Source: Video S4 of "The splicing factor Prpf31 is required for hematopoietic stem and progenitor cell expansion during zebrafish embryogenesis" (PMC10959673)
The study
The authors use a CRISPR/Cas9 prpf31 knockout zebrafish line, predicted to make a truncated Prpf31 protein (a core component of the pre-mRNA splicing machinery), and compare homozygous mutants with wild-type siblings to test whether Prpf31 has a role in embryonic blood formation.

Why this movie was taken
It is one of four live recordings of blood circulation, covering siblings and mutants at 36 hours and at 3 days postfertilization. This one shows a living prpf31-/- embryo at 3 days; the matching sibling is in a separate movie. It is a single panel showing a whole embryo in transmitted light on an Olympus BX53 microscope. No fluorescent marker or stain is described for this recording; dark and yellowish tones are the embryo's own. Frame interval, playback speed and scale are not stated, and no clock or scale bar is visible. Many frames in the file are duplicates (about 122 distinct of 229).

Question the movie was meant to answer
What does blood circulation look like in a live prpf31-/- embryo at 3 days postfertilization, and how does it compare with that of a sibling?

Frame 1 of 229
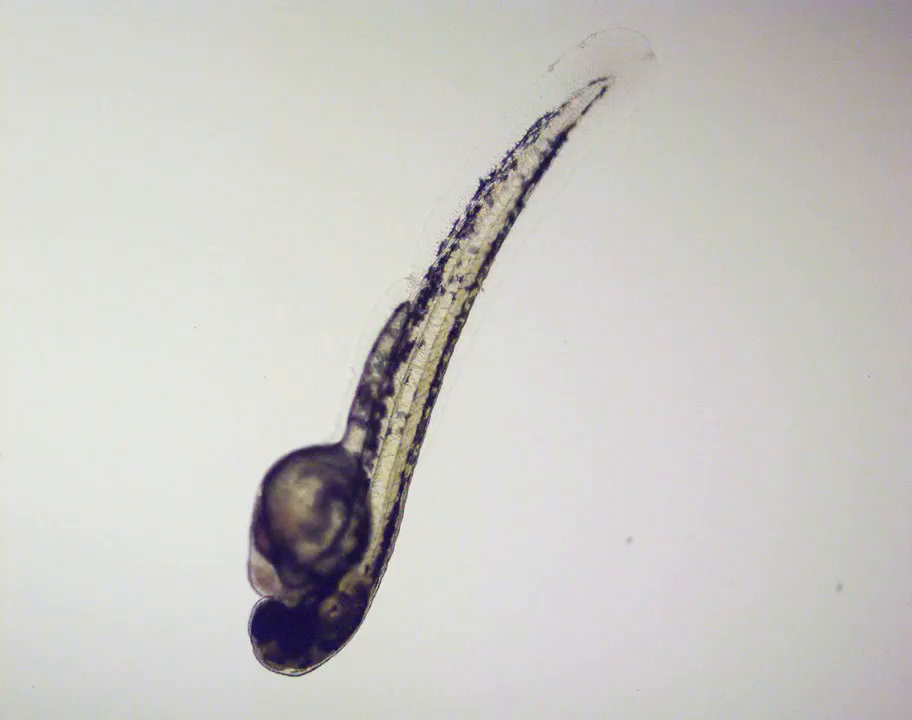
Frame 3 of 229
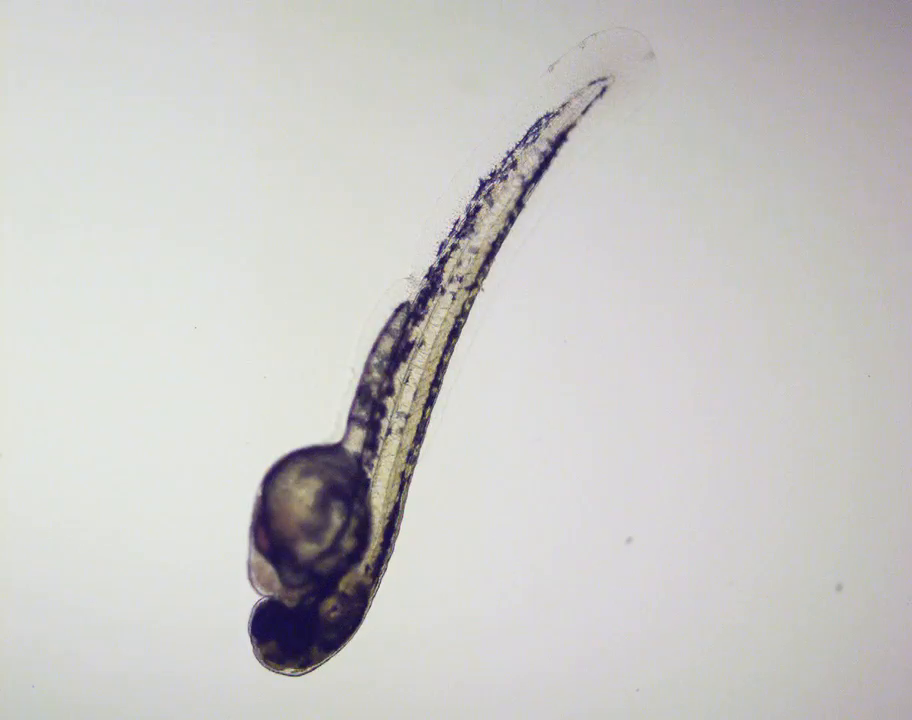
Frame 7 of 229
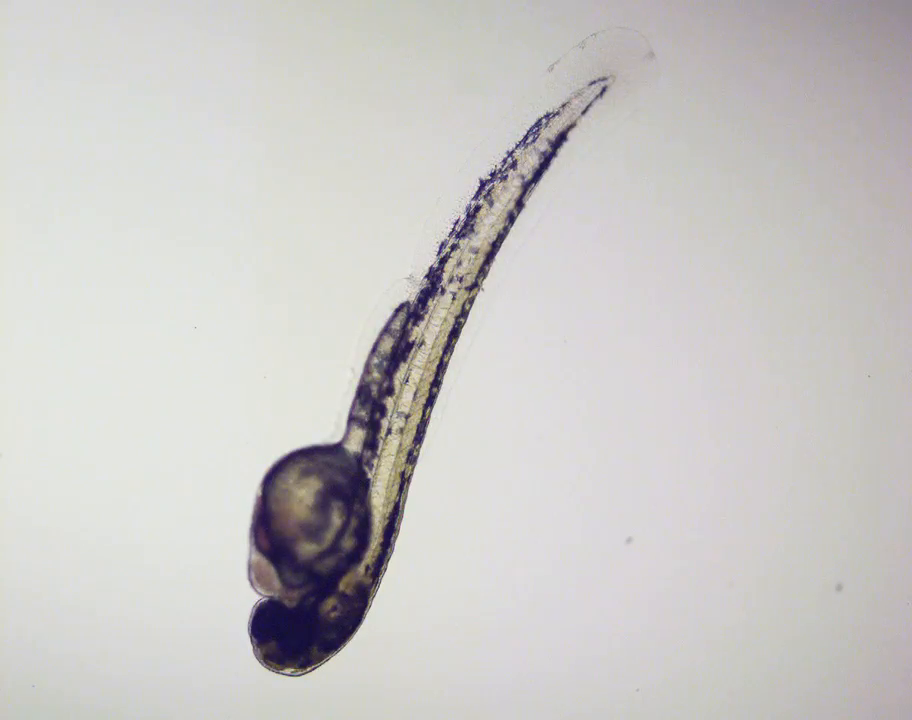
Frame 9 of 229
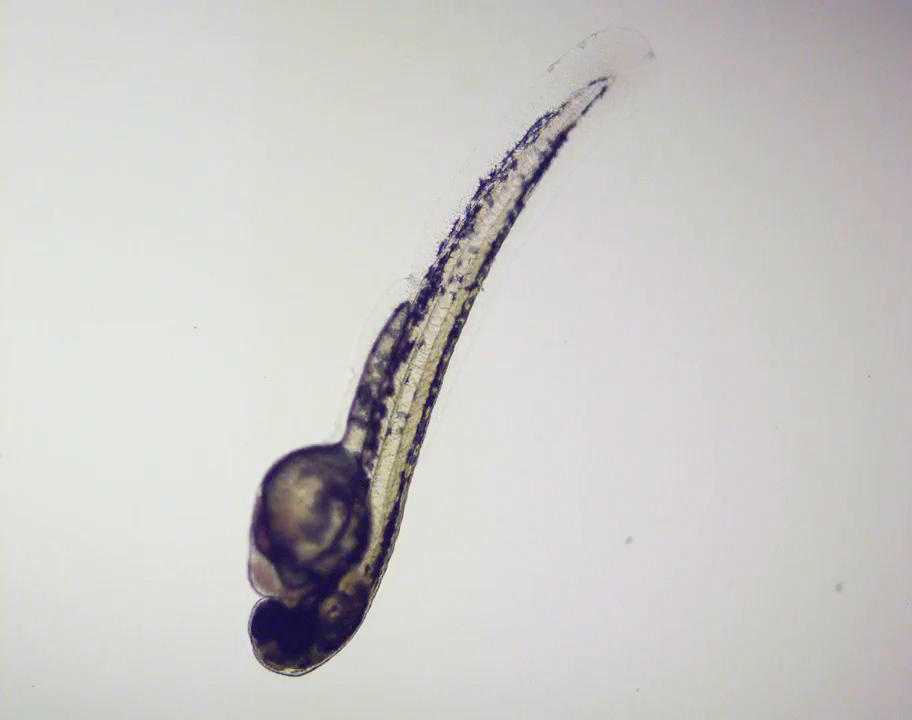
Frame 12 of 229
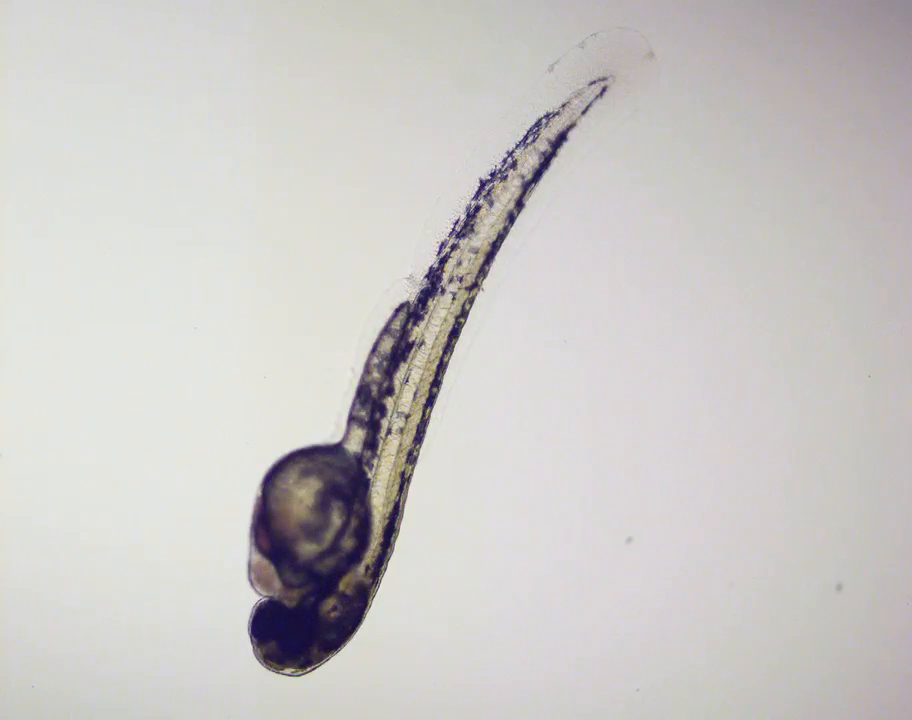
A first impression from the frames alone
The heart holds blood and beats regularly, but no blood movement reaches the trunk or tail. Frames: the kymograph shows about twelve brief palings of the tinted chamber, roughly 20 frames apart, while the tail close-ups look the same at every sampled time and no moving cells were detected in the trunk vessels. The notes report plain streaming in the sibling. Established: red cells normally make aortic and venous flow visible at this stage. Inference: red cells are not simply absent, because the heart and its inflow stay tinted. The block could be too few cells, a poor stroke, a closed or narrow vessel, or blood taking a short loop through the head, where dense pigment hides flow. Separating these decides whether the defect is in blood formation or in delivery.

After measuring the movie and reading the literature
Beating, tinted heart but no visible trunk flow
In the one filmed 3-day-old splicing-factor mutant fish, the heart beats regularly and its chamber looks blood-tinted, yet no moving blood cells can be detected in the trunk or tail; why is untested.

What cannot be tested comes first: cardiac output, vessel patency at 3 dpf, red-cell number and repeatability. Only one mutant was filmed at this age, so the claim is about one embryo and its cause is untested.

In that embryo the tinted heart chamber contracts about every 20 file frames, much like the sibling if frame rates match, paling at each beat and regaining its tint. Trunk and tail show no streaming: zero pixels pass a threshold that over 5,600 pass in each of the three other movies, and 21 of 21 trunk kymographs lack moving streaks. The method sees the heart in the same file, would clearly recover flow at about 0.3 of sibling contrast, and still finds vessels in a sibling movie blurred to similar sharpness. Stronger blur would hide them, and sparse cells, creep, plasma flow and a loop inside the pigmented head remain possible.

Is this failure to make blood or to move it? In other mutants at 3 dpf, Figure 2C shows globin transcripts still plain in yolk, trunk and tail, two of three not significantly reduced; the third is, and all are strongly reduced at 4 dpf. So red cells were probably present in this trunk and not moving, an inference across embryos. Vessels were checked only to 48 hpf. The line is abnormal from 60 hpf and dies at 4-5 dpf, so circulatory collapse in a failing embryo is the plainest account; too few cells, blocked vessels and clumping as in smarca5 mutants stay open.

The nearest paper is the source itself, which reports 'less flowing cells' for this pair. What is left is that trunk flow is undetectable rather than merely reduced, beside a beating heart. Whether stasis adds to the late blood defects is open. The authors answer it partly with identical circulation at 36 hpf, but the two 36 hpf movies, labelled sibling and mutant, appear to show one embryo in one dish: body and debris align at nearly one offset (r 0.94 and about 0.87; control). A mix-up is the simplest guess. Until clarified, those clips do not show normal mutant flow. Against a purely secondary defect, cmyb already falls at 36-42 hpf.

Another splicing mutant, zrsr2, loses tail stem cells with cardiac oedema, so the kind is familiar. Decisive test: gata1:DsRed; kdrl:GFP with dextran and cardiac output in genotyped embryos at 36, 48, 60 and 72 hpf.

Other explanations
(1) Too few red cells (authors' 'less flowing cells'), about 20%. For: hbae1.1 drop at 3 dpf, globin loss at 4 dpf. Against: hbae3/hbbe1 ns at 3 dpf; tinted chamber.
(2) Closed or narrow vessels, or a short head/yolk loop, about 10%. For: tint near heart; patency never tested; head hidden. Against: flk1:EGFP vessels reported well organised, but only at 48 hpf.
(3) Clumping or clotting of red cells, about 5%. Precedent smarca5; pigment hides any clump here.
(4) Flow hidden by pigment, defocus or compression, about 5%. Against: heart motion survives; injection and 1-px blur controls. For: 3-px blur removes nearly all sibling flow pixels; sparse or creeping cells would be missed.
(5) One moribund or anaesthetised embryo, not representative: cuts across all and cannot be excluded (n=1).
Retrograde sloshing at the inflow: neck and rim darken with the beat, but not with a blood-like colour change; tissue displacement is simpler.

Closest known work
Nearest: PMC10959673 (source, opened): this same movie, reported as fewer flowing cells. Left as new: measured absence of detectable trunk flow with a beating heart in 1 of 1 embryo, and the S1/S2 match. 
PMC7913766 (opened): same line, defects from 60 hpf, death 4-5 dpf; passages read do not mention circulation. 
PMC9501576 zrsr2 (opened): splicing mutant losing CHT cmyb and later hbae1, with mild anaemia and cardiac oedema; flow arrest not found in passages read. 
PMC8492694 sart3 (opened): splicing-factor HSPC defect; search terms found no flow or heart result. 
PMC8594921 smarca5 (opened): red cells made but clumped in the caudal vein plexus; a different cause. 
PMC8539454 review (opened): blood flow promotes HSC formation; silent-heart results conflict. 
PMC6341084 plcg1 (abstract only): aortic flow disrupted and HSPC formation lost.

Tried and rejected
Slow first-to-last change in the trunk: above background, follows texture, inconclusive for creep. Raised tail SD in the first pass: opening compression ramp plus texture. Lag-5/lag-1 ratio did not separate sibling from mutant, so it supports neither view. S1/S2 correlation without alignment was about 0, before the offset was found. The 36 hpf heart periods could not be resolved by Fourier peak. Retrograde blood pulse at the inflow: not supported by colour.

